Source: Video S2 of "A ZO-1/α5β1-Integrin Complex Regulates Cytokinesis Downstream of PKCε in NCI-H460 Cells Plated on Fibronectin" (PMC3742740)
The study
The authors silence or mutate ZO-1, α5-integrin and the kinase PKCε in NCI-H460 cells, a human non-small cell lung cancer line, and examine cell division by live imaging and staining. α5-integrin is part of α5β1-integrin, the main receptor these cells use to attach to fibronectin.

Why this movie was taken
It shows the α5-integrin silenced condition (siRNA; printed label "Alpha5 sil."). A separate movie shows control silenced cells. Cells were plated on fibronectin-coated wells or coverslips in medium with 10% serum and filmed at 37°C, 5% CO2, with a 20× objective. It is a single greyscale panel; no fluorescent marker is mentioned, and it looks like transmitted light (probably phase contrast, not stated). The printed clock is h:min and runs from 00:00 to 01:30 over 10 frames; the matching figure gives one frame per 10 min. No scale bar is visible in the frames seen.

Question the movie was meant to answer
How does a cell with silenced α5-integrin go through division on fibronectin, in shape, timing and outcome?

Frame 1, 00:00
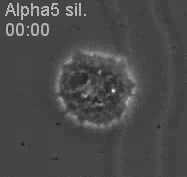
An NCI-H460 lung cancer cell sits alone on fibronectin, short of α5-integrin because of siRNA. Normally α5 pairs with β1 to form a receptor that grips fibronectin outside and, through adaptor proteins, holds actin inside. In adherent cells generally, entry into mitosis dismantles most focal adhesions while cortical actomyosin stiffens and osmotic pressure rises, so the cell rounds up. Some integrin contacts and retraction fibres usually persist, helping to orient the spindle, resist the pull of the cleavage furrow and let the daughters respread and separate. Silencing α5 tests how far shape, timing and completion of division depend on this receptor; other fibronectin-binding integrins, such as αv types, or residual α5 could partly compensate.

At the start the cell has a nearly circular, slightly angular outline, a modest bright halo, a granular interior and no broad lamella or long protrusions. Two cells in the control-silenced movie look much the same at this clock time, and one of them already shows a metaphase plate. The look here therefore fits a cell in mitosis and is no sign of weak adhesion. No plate, furrow or clear nucleus is resolved, so the exact stage is open; a smooth, dark area lies off-centre and could be a vacuole. The cell covers about 1.5 to 2 times the area of those controls, if both films share one scale. It may be polyploid, perhaps from an earlier failed division, or simply a large cell.

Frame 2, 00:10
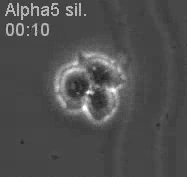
The cell is dividing three ways: within ten minutes, clefts have cut inward from three sides toward the centre, leaving three plump lobes of broadly similar size. Furrows normally form only after anaphase onset, where microtubules from the spindle activate RhoA and local actomyosin contraction, so the cell was probably in metaphase or early anaphase at 00:00. In the control-silenced movie both cells also furrow within these ten minutes, but each makes a single furrow, so here the number of furrows is abnormal and their onset is not detectably late.

Three furrows suggest a tripolar spindle, though neither poles nor chromosomes are visible. Extra centrosomes, perhaps from an earlier failed division, which would fit the large starting cell, or a split pole could produce it. In other cancer cells, integrin-anchored retraction fibres help cluster surplus centrosomes into two poles (PMC12121739), so loss of α5 might weaken that step, but one cell cannot show cause. The lobes' brighter rims fit taller, rounder bodies. Blebbing or death seems less likely given these few large, smooth lobes. The furrows have not visibly sealed: only a paler band parts the upper and lower right lobes near the centre, where cytoplasm may still connect all three.

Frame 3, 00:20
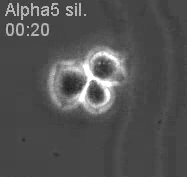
The three furrows have finished most of their work: continuous clefts now part three rounded bodies where the lobes still merged at the centre ten minutes ago. The contractile actomyosin rings have probably closed down to thin bridges, with cortical tension rounding each daughter behind them. The intense three-armed boundary is partly halo from steep cell edges, so it shows deep clefts but cannot prove that the membranes have sealed. The lower daughter tapers to a point at the junction, as expected if a narrow bridge still tethers it there; no midbody is resolved.

The daughters look less equal than I described earlier, with the lower one smallest. A tripolar spindle often shares out chromosomes unevenly too, but DNA is not visible here. Strong ingression despite silencing suggests that furrowing itself needs little α5 in this cell, although residual α5 or other integrins may help. Final abscission remains untested, and three-way divisions often fail by later fusion.

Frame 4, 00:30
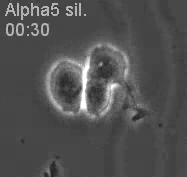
One of the three furrows is regressing: the upper and lower right daughters have rejoined. The bright cleft between them has vanished from its inner part, leaving an outer notch and only a slightly paler band of cytoplasm between two dark central regions. These are probably the thick cell bodies around re-forming nuclei, since control-silenced daughters have the same dark centres, but no nuclear edge is resolved. The left daughter remains behind a straight, sharp cleft. Furrows usually regress when the ring or young midbody loses its anchorage to the membrane before abscission, so the 00:20 clefts were deep but at least this one was not sealed. Flattening could hide a boundary between overlapping cells, but the shared outline favours fusion, which would leave a binucleate cell.

The daughters are also relaxing from their rounded state, with wider bodies and weaker halos, as cortical tension falls and respreading begins. A thin, dark strand runs from the upper right daughter to a dark patch; it could be a protrusion attaching to fibronectin, or debris. In the control-silenced movie one pair of daughters is already moving apart at this time. Weak α5-dependent traction might have failed to hold these daughters apart, but a tripolar division can fail this way on its own.

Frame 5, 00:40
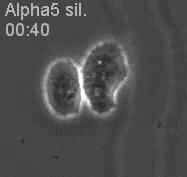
The two right-hand daughters are completing their merger into one larger cell. The deep notch left by their failed furrow has opened into a shallow dent, and granular cytoplasm runs uninterrupted from end to end, which strengthens the case for fusion over overlap. Once the contractile ring lets go, cortical tension and membrane flow can smooth two joined lobes into one outline. The two dark centres are no longer distinct, as expected if both thick cell bodies have flattened together, so a binucleate cell remains an inference.

The left daughter holds its boundary, and its contact with the fused cell has shortened as the gaps above and below widen. This furrow is therefore not regressing, although a thin bridge could be hidden there. A three-way cleavage is thus becoming a two-cell outcome. Neither cell has formed a thin spreading margin. Control-silenced daughters already have a pale, granular skirt around the cell body at this time, so weak adhesion is possible here, though these larger, abnormal cells may just respread later. The strand and dark patch are gone, so they were probably drifting debris rather than an anchored protrusion.

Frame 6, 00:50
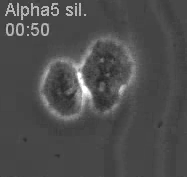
The fused daughter has nearly erased its failed furrow. The dent on its outer side has filled to an almost straight margin, about half as deep as ten minutes ago, and no boundary reappears between the former lobes; fusion is now the strongest reading. Cortical tension probably rounds out the dent while the edge spreads into it, drawing on membrane left folded by the furrow. A small bright bump remains where the dent was deepest, perhaps a membrane fold, a bleb or a remnant of the abandoned furrow.

Both cells are flattening further, with wider, slightly angular outlines and softer halos, as mitotic rounding is reversed. Their areas grow by roughly 13% (fused) and 6% (left) in these ten minutes. Despite α5 silencing, some respreading therefore continues, perhaps through residual α5 or αv integrins, but neither cell shows a broad lamella or pulls away.

The left daughter keeps its sharp, short boundary with the fused cell. The brightest part lies toward the lower end, where a bridge could hide within the halo, so abscission remains unproven. Nuclei are still not clear enough to count.

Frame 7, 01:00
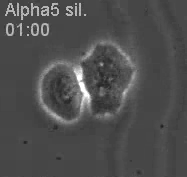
The fused cell is reshaping around a few points instead of spreading all around. Its rounded outline has become a polygon, with corners pushed out and straight or slightly hollow edges between them, while its area rises by only about 3%. Adherent cells take this shape when discrete adhesions hold the corners and actomyosin pulls the free edge inward. Despite α5 silencing, this cell therefore probably grips the substrate, perhaps through residual α5, αv integrins or binding to serum proteins. The bump at the old furrow is fainter and the margin there stays slightly hollow, but no boundary crosses the cytoplasm, so fusion still holds.

The left daughter stays smooth and oval. It has no corners yet, but it is not lagging in area, which grows by about 6%. Between the cells, the bright gap has widened at its upper end and a thin dark line now crosses its middle. This could be an intercellular bridge with its midbody, which would place it higher than I guessed at 00:50 and mean abscission is incomplete. A control-silenced pair shows a similar dark thread across its bright gap at 00:40–01:00, as the daughters draw apart. A simple membrane contact would look similar.

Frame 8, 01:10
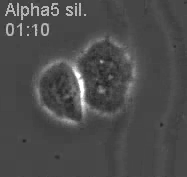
The left daughter now also spreads by pushing out a corner. Its oval outline has sharpened at the lower end of the contact, while the fused cell's facing flank advances too, so the gap that separated the cells there has closed. Actin-driven protrusion probably pushes this corner out along its neighbour, perhaps held by residual α5 or other integrins, so the contact lengthens again instead of the cells pulling apart.

The fused cell keeps flattening: its halo is softer, its area grows by about 14%, and the hollow edges between its corners have mostly filled out. Its margin is therefore advancing between the earlier grip points, or some of those grips were short-lived. The last trace of the bump at the old furrow is gone. No boundary has returned across its cytoplasm; the small bright bodies inside are more likely vesicles or vacuoles than countable nuclei.

The thin dark line across the bright gap persists at nearly the same place, though fainter. That modestly favours an intercellular bridge over a passing contact, so abscission may still be pending.

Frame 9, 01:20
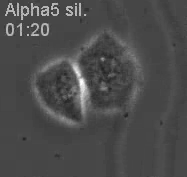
Both cells are now spreading by pushing out corners. The left daughter's oval has become a rounded triangle with a new outer corner facing away from the contact. The fused cell has drawn its upper end into a broad point and advanced its right flank, gaining about 13% in area. Actin polymerisation probably drives these corners out, adhesions hold them, and actomyosin straightens the edges between. Softer halos show continued flattening, so the cells can still spread with α5 silenced, though neither has a broad lamella.

The fused cell's lower margin stays where it was on the dish while the upper end and right flank advance, so spreading is uneven. Its lower flank has pulled off the left daughter, widening the gap there. This may be early polarisation, but the cells have not separated.

The dark line crosses the gap at nearly the same place for a third frame, which strengthens the case for a persistent bridge, though a small membrane contact remains possible. No boundary has returned in the fused cell.

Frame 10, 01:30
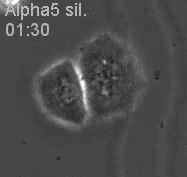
The fused cell keeps spreading on the side away from its sister: its right flank, already advancing at 01:20, pushes out into a new corner, while its upper point holds and the lower margin moves little. Two successive advances of the same flank are consistent with my suggestion of early polarisation, but do not prove it. Its area has grown by about another 12% and its outer halo is now very faint, so it is flatter, and no boundary has returned. The left daughter has changed little, and its rim stays brighter, so it is probably less flat.

The gap at the fused cell's lower flank, which I saw widening, has narrowed again. The cells are thus not pulling apart, and the dark interruption persists at mid-contact, now ending in a small dot on the fused cell's side. It may be a bridge with a midbody, so abscission remains unproven. In the control-silenced movie one pair has a visible gap between daughters by now, but the other pair still touches, so contact alone is no sign of the silencing.

With α5 silenced, this cell furrowed three ways, lost one furrow and ended as two unequal, touching cells, one probably multinucleate. Causation needs more cells, control and silenced.

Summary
A dividing cell normally rounds up, contracts an actomyosin furrow between its separating chromosome sets, then respreads through integrin adhesions while abscission cuts the last bridge. This NCI-H460 cell, with α5-integrin silenced, starts large and nearly circular (00:00), looking otherwise like control-silenced cells about to divide. By 00:10 it has furrowed from three sides, and by 00:20 three rounded, unequal lobes lie behind deep clefts, which suggests a tripolar spindle, though no chromosomes are visible. At 00:30 the furrow between the two right-hand lobes regresses. Their cytoplasm becomes continuous and their shared outline is nearly smooth by 00:50, so they probably form one multinucleate cell. The left daughter keeps its boundary throughout. Both cells flatten from 00:30; by 01:30 the left covers about 1.5 times and the fused cell almost twice its 00:30 area. The fused cell pushes out corners from 01:00 and the left daughter from 01:10, probably using actin protrusion with residual α5 or other integrins. From 01:10 the fused cell's right flank keeps advancing away from its sister, without proof of stable polarity. At 01:30 two unequal cells still touch, and complete separation remains unproven.

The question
The movie answers partly. In shape, this α5-silenced cell cleaves three ways (00:10–00:20), where both dividing cells in the control-silenced movie make one furrow. It later respreads without a broad lamella (00:50–01:30), and lacks the thin skirt that control daughters show by 00:30–00:40. In timing, furrows appear within ten minutes, as in the controls, and one regresses by 00:30; mitotic entry and anaphase are not seen, so the length of mitosis cannot be measured. In outcome, two unequal, touching cells remain, one a fusion of two lobes. One control pair shows a thin bridge at 00:40–01:00 and then a gap; the other still touches at 01:30, so contact alone is not abnormal. Spindle poles, DNA and membrane sealing are invisible. One silenced cell against two controls cannot show that α5 loss caused the defect, how often it occurs, or how much α5 remained.

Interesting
First, the cell at 00:00 covers about 1.5 to 2 times the area of the two control cells at the same clock time, if both films share one scale. It may have been polyploid from an earlier failed division, which would supply extra centrosomes; others report that multipolar mitoses often follow cytokinesis failure (PMC13325660). I am moderately sure of the size and unsure of its cause. Following silenced cells through two divisions with DNA and centrin labels would test it.

Second, only one of three furrows failed, between the two smaller lobes. It may have lacked enough central spindle or anchored ring. In fibroblasts, furrows ingress without anchorage but abscission needs it (PMC5058720), and silencing β1-integrin raises binucleation (PMC4571092); this regression came earlier than an abscission defect would predict. The regression is fairly certain, its cause a guess. Imaging tubulin, anillin and chromosomes in control, silenced and α5-rescued cells would test this.

Third, a dark interruption persists at mid-contact from 01:00 to 01:30, staying at the same place on the dish. It resembles the control pair's thread, which is no longer clear by 01:10, so it could be an uncut bridge with a midbody, or a membrane contact; confidence is low to moderate. Staining tubulin and CEP55, or photobleaching cytoplasmic GFP in one cell, would show whether they remain connected.

